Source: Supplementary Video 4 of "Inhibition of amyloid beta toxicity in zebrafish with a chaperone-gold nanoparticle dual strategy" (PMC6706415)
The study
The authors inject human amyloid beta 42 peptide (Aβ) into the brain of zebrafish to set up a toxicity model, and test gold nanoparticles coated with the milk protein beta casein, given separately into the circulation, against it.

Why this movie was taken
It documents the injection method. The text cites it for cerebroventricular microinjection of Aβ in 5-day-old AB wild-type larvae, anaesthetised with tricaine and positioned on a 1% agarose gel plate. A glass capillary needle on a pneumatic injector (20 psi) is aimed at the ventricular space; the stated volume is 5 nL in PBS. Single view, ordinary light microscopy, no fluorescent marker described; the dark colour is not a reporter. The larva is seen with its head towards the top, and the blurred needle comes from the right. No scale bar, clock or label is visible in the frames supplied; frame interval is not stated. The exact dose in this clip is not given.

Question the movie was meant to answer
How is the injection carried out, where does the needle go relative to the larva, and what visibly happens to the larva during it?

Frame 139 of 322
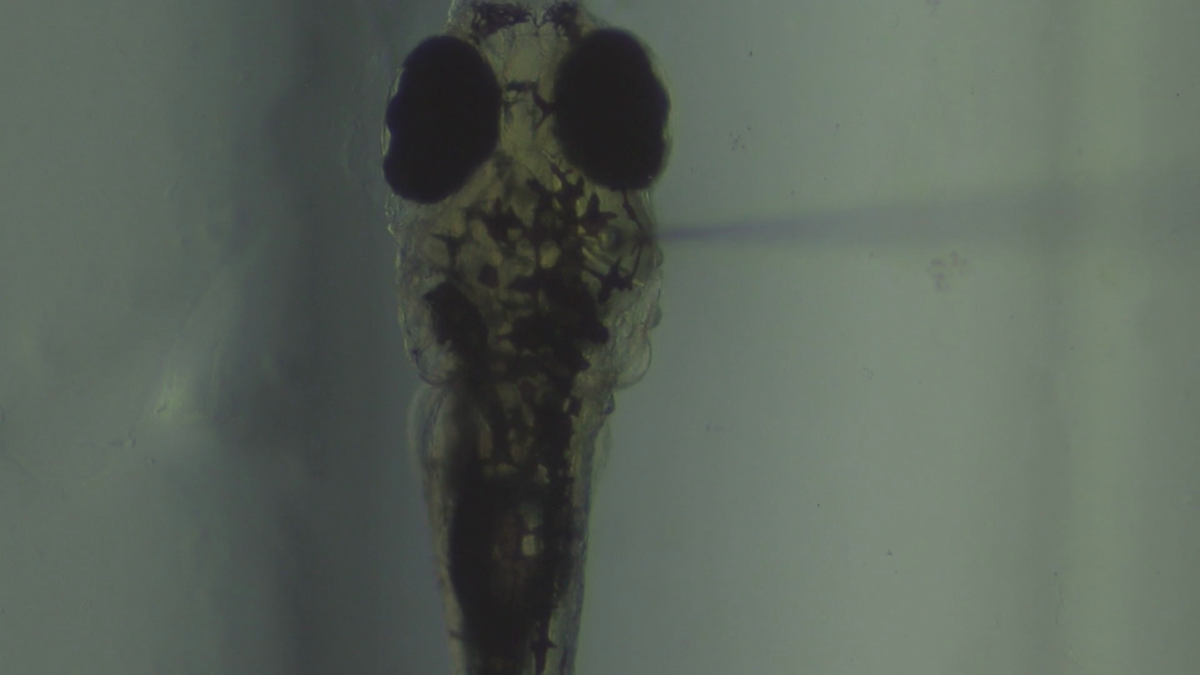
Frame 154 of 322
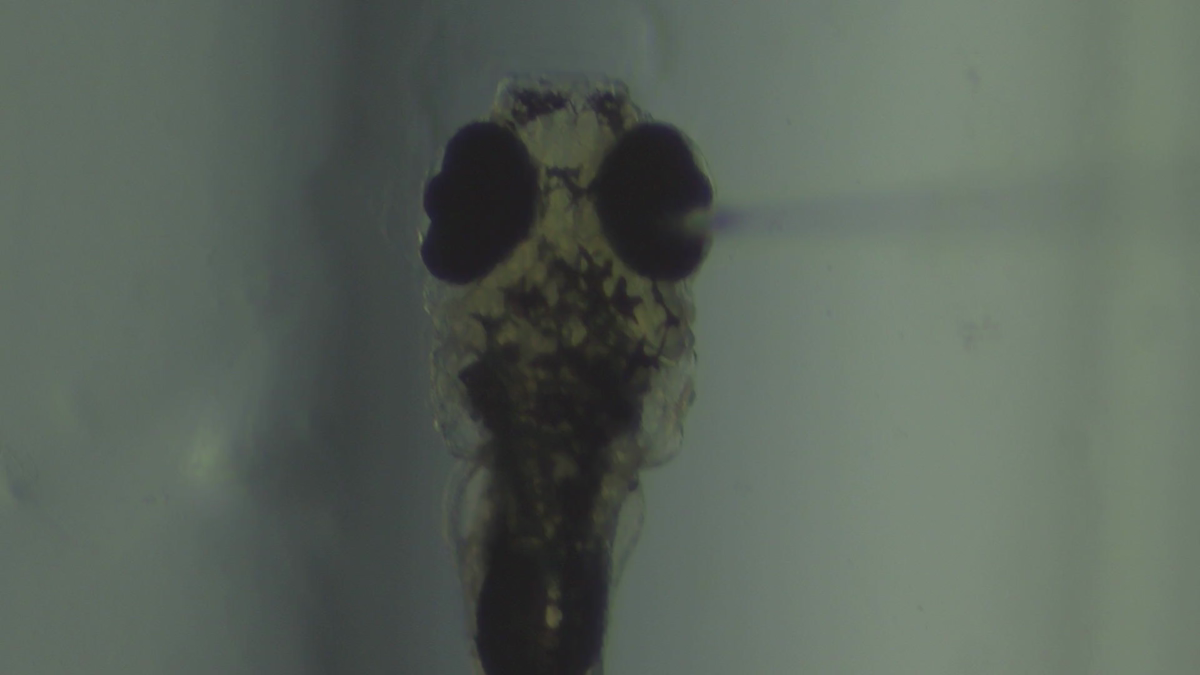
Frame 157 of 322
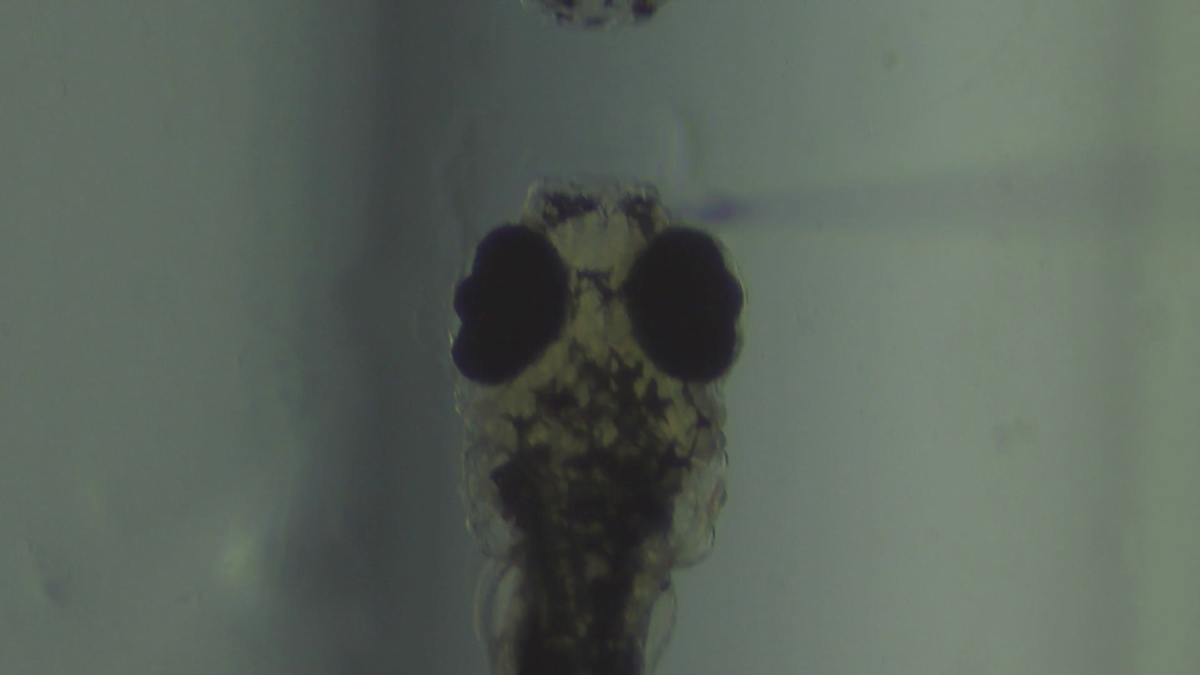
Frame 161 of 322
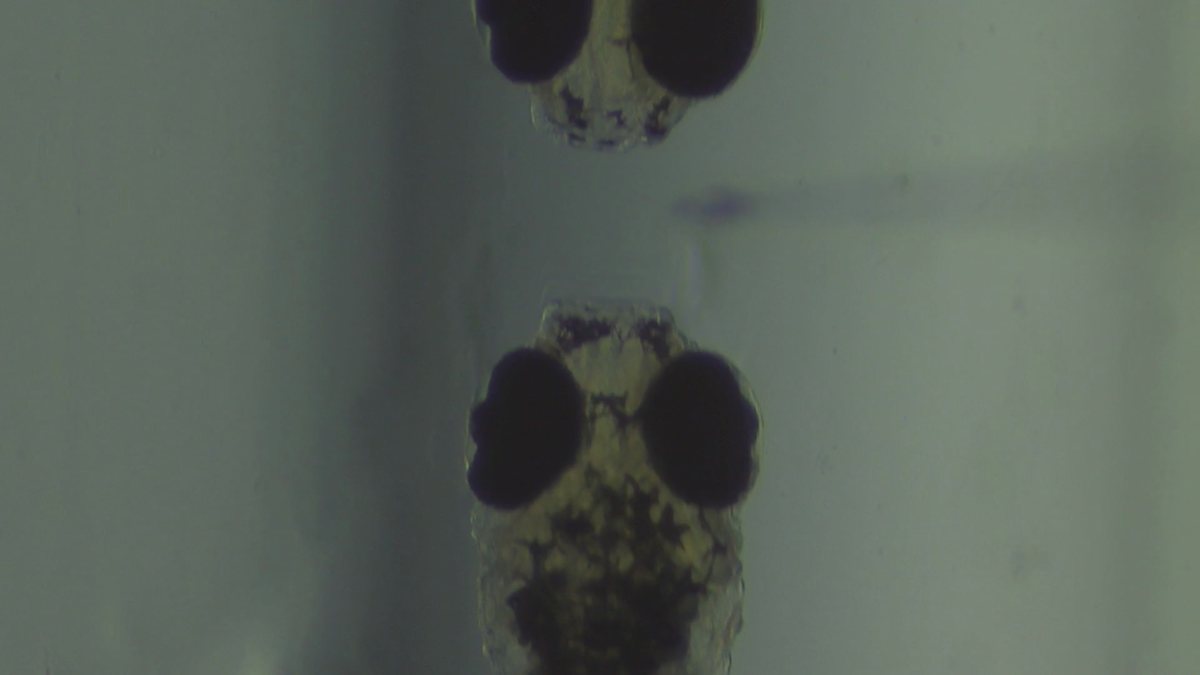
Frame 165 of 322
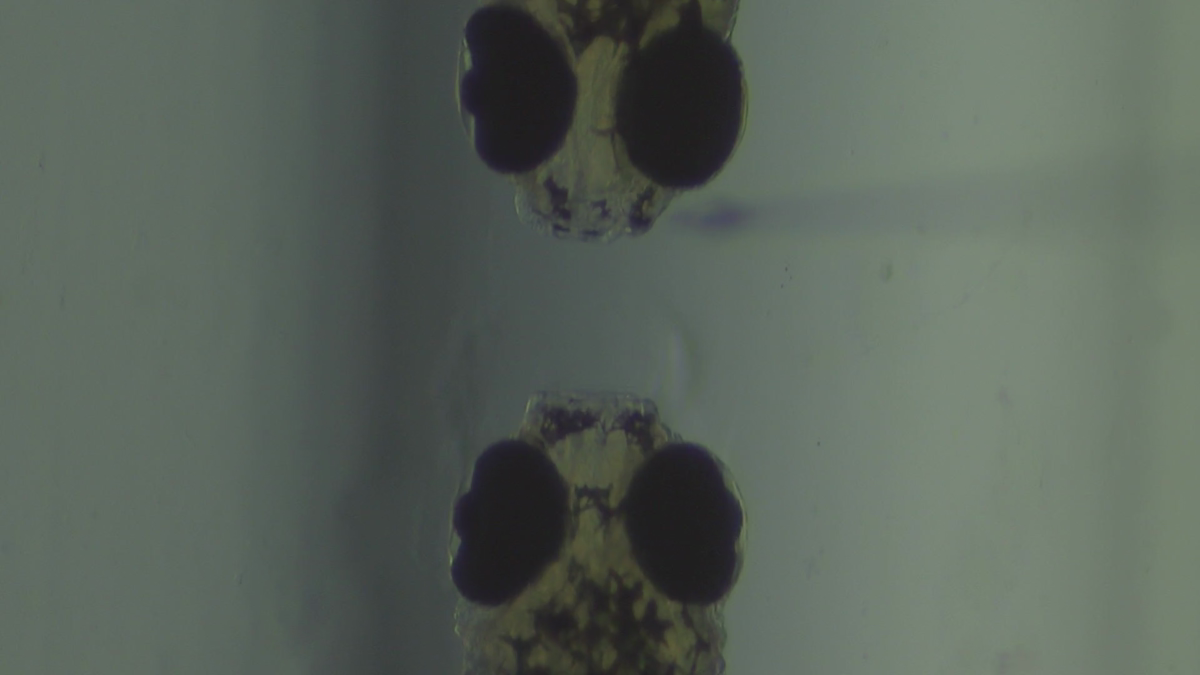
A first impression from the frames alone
Both loaded heads show a single-step mechanical change during needle contact. Seen: in larva 1 the axial lines shorten and nearby melanophores spring toward the needle within one frame (113-114); in larva 2 the spot and lines change abruptly at 241-242, followed by partial recoil. These steps come about 57 and 41 frames after first contact (57 and 201), and full release comes after about 90 and 86 frames. Inference: a sudden event inside a slow load could be tissue giving way, an operator retraction, a refocus or a pressure pulse. Simple pop-through fits larva 1 poorly, because tissue sliding outward along a still needle should leave as much or more glass inside, yet the lines shorten. This is the best candidate time marker for an otherwise invisible delivery, but it does not prove delivery.

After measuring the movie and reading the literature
Fish head springs back during needle injection
In one of two young fish, and more weakly in the other, head tissue pushed aside by a needle suddenly sprang back toward it; why is untested, and the jump cannot be used to tell when the fluid went in.

What cannot be decided comes first. The needle tip is hidden, no trigger or tracer was recorded, and my test for needle motion along its axis did not work reliably on visible withdrawals. So the event is seen; its cause is inferred.

The movie shows a blurred glass needle pressed into the heads of two anaesthetised larvae. In one of the two a sudden step is clear. Between frames 113 and 114 core head tissue moves 12.7 px toward the needle, against a median of 0.8 px and a next-largest core step of 4.1 px. Midline pigment moves about 17 px, eyes and outlines only 2-3 px. The background stays still and plate specks stay sharp, so stage or focus jumps are unlikely. In the second larva the step is smaller and spread over frames (5.8, 3.7, 3.1 px), similar or larger steps follow, and the claimed partial recoil is absent.

In larva 1 the shaft jumps 5.4 px in the same frame, as the reader's refutation test required. In larva 2 it moves 1.9 px, which is ordinary there. Elsewhere shaft and tissue steps hardly correlate (0.2), so the shaft jump may be rebound rather than cause.

In two of two larvae the step lies where inward loading turns to outward release: 11.6 and 6.2 px inward in the ten frames before, 10.9 and 6.7 px outward in the ten after. These windows were chosen after seeing the events, and larva 1 had an earlier swing. I favour the start of withdrawal with stuck tissue slipping back (about 50%), but pop-through followed by elastic recovery is close (about 32%). The reader's argument from shortening lines is weakened, not removed: the line ends beside a pigment window that moves too.

A pressure pulse is less likely (about 14%). Larva 1 does not widen in the event frame; larva 2 widens 0.7 px, and both widen slowly afterwards, which roughly returns the earlier squeeze but could also be filling. In Video 5, two visible delivery steps in one larva come with small local bulging and no matching shaft jump, a weak contrast because organ and view differ and its shaft is noisy.

The passages and figures I opened (Fig. 3, Supplementary Fig. 7) do not mention the event. Load followed by a sharp drop is standard needle mechanics (PMC5855056). What remains is one clear and one weak example in the larval head: an ordinary handling event, not a delivery clock.

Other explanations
1. Pop-through or tissue giving way with the needle held (about 32%). For: slow load then sudden drop is the standard insertion pattern (PMC5855056); a bent capillary would rebound, explaining the L1 shaft jump. Against: no renewed inward loading in the next 10-20 frames; 4-10 px of line shortening beyond tissue carry is unexplained, though melanophores mask the line end.
2. Injection pressure pulse (about 14%). For: L2 widens 0.7 px in the event frame, rank 2 in its window; both heads widen in the next 10 frames (L1 +5.2, L2 +2.8 px), which could be slow filling; vertical swelling is invisible. Against: that widening about returns the prior narrowing (-4.8, -2.9 px), as elastic recovery would; L1 width in the event frame is -0.3 px, rank 57. In Video 5, 2 of 2 redness steps in one larva (thorax R/G 0.971 to 0.984; 0.991 to 1.002) come with local outline change: left -3.2 px at one row in the first, right +1.1 to +1.9 px in the second, shaft 0.2 and 0.0 px. This contrast is weak: other rows move about 0.5-1.0 px, one row is erratic, the shaft in that movie varies by up to 3 px anyway, and a 2-4 px body step at 118->119 comes before the redness rise. Different organ and view.
3. Refocus, stage jump or dropped frame (about 4%): static background and unchanged speck sharpness. L2 far-outline sharpness halves (10.4 to 5.5); the box was fixed while the outline moved, so body roll is not excluded.

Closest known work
Nearest: PMC5855056, opened at passages: needle-insertion review; force rises in the deformation phase and drops sharply at insertion, with stick-slip friction and extraction. Same kind of event. What is left as new is only a frame-level image of it in the larval zebrafish head, clear in 1 of 2 larvae. PMC2791086, opened at passages: dye-marked brain ventricle injection; squashing is linked to a blunt or large tip, and an insufficiently sharp needle to poor control of puncture speed; no frame-level recoil in those passages. PMC6357019, opened at passages: embryo microinjection review, deformation and dimple tracking; chorion/membrane, not larval head. PMC10825123, opened at passages: robotic larval injection; no recoil there. PMC4154875, opened at passages: Abeta ventricle injection at 24 hpf with dye tracer. Five searches gave no closer match among titles and openings; PMC13055049 (robotic hindbrain ventricle injection) was listed but not opened.

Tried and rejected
Phase correlation failed on an unsupported option; template matching used instead. TV-L1 flow gave about 4 px where patches gave 12-17 and was not used for size. Small search windows saturated at 14 px; redone wider, where the near-melanophore match stayed poor (NCC 0.54) and is not relied on. Axial shaft estimation was inconsistent on visible withdrawals. Line end rejected as a tip marker because pigment masks it. Fixed-box sharpness of the far outline is confounded by motion.

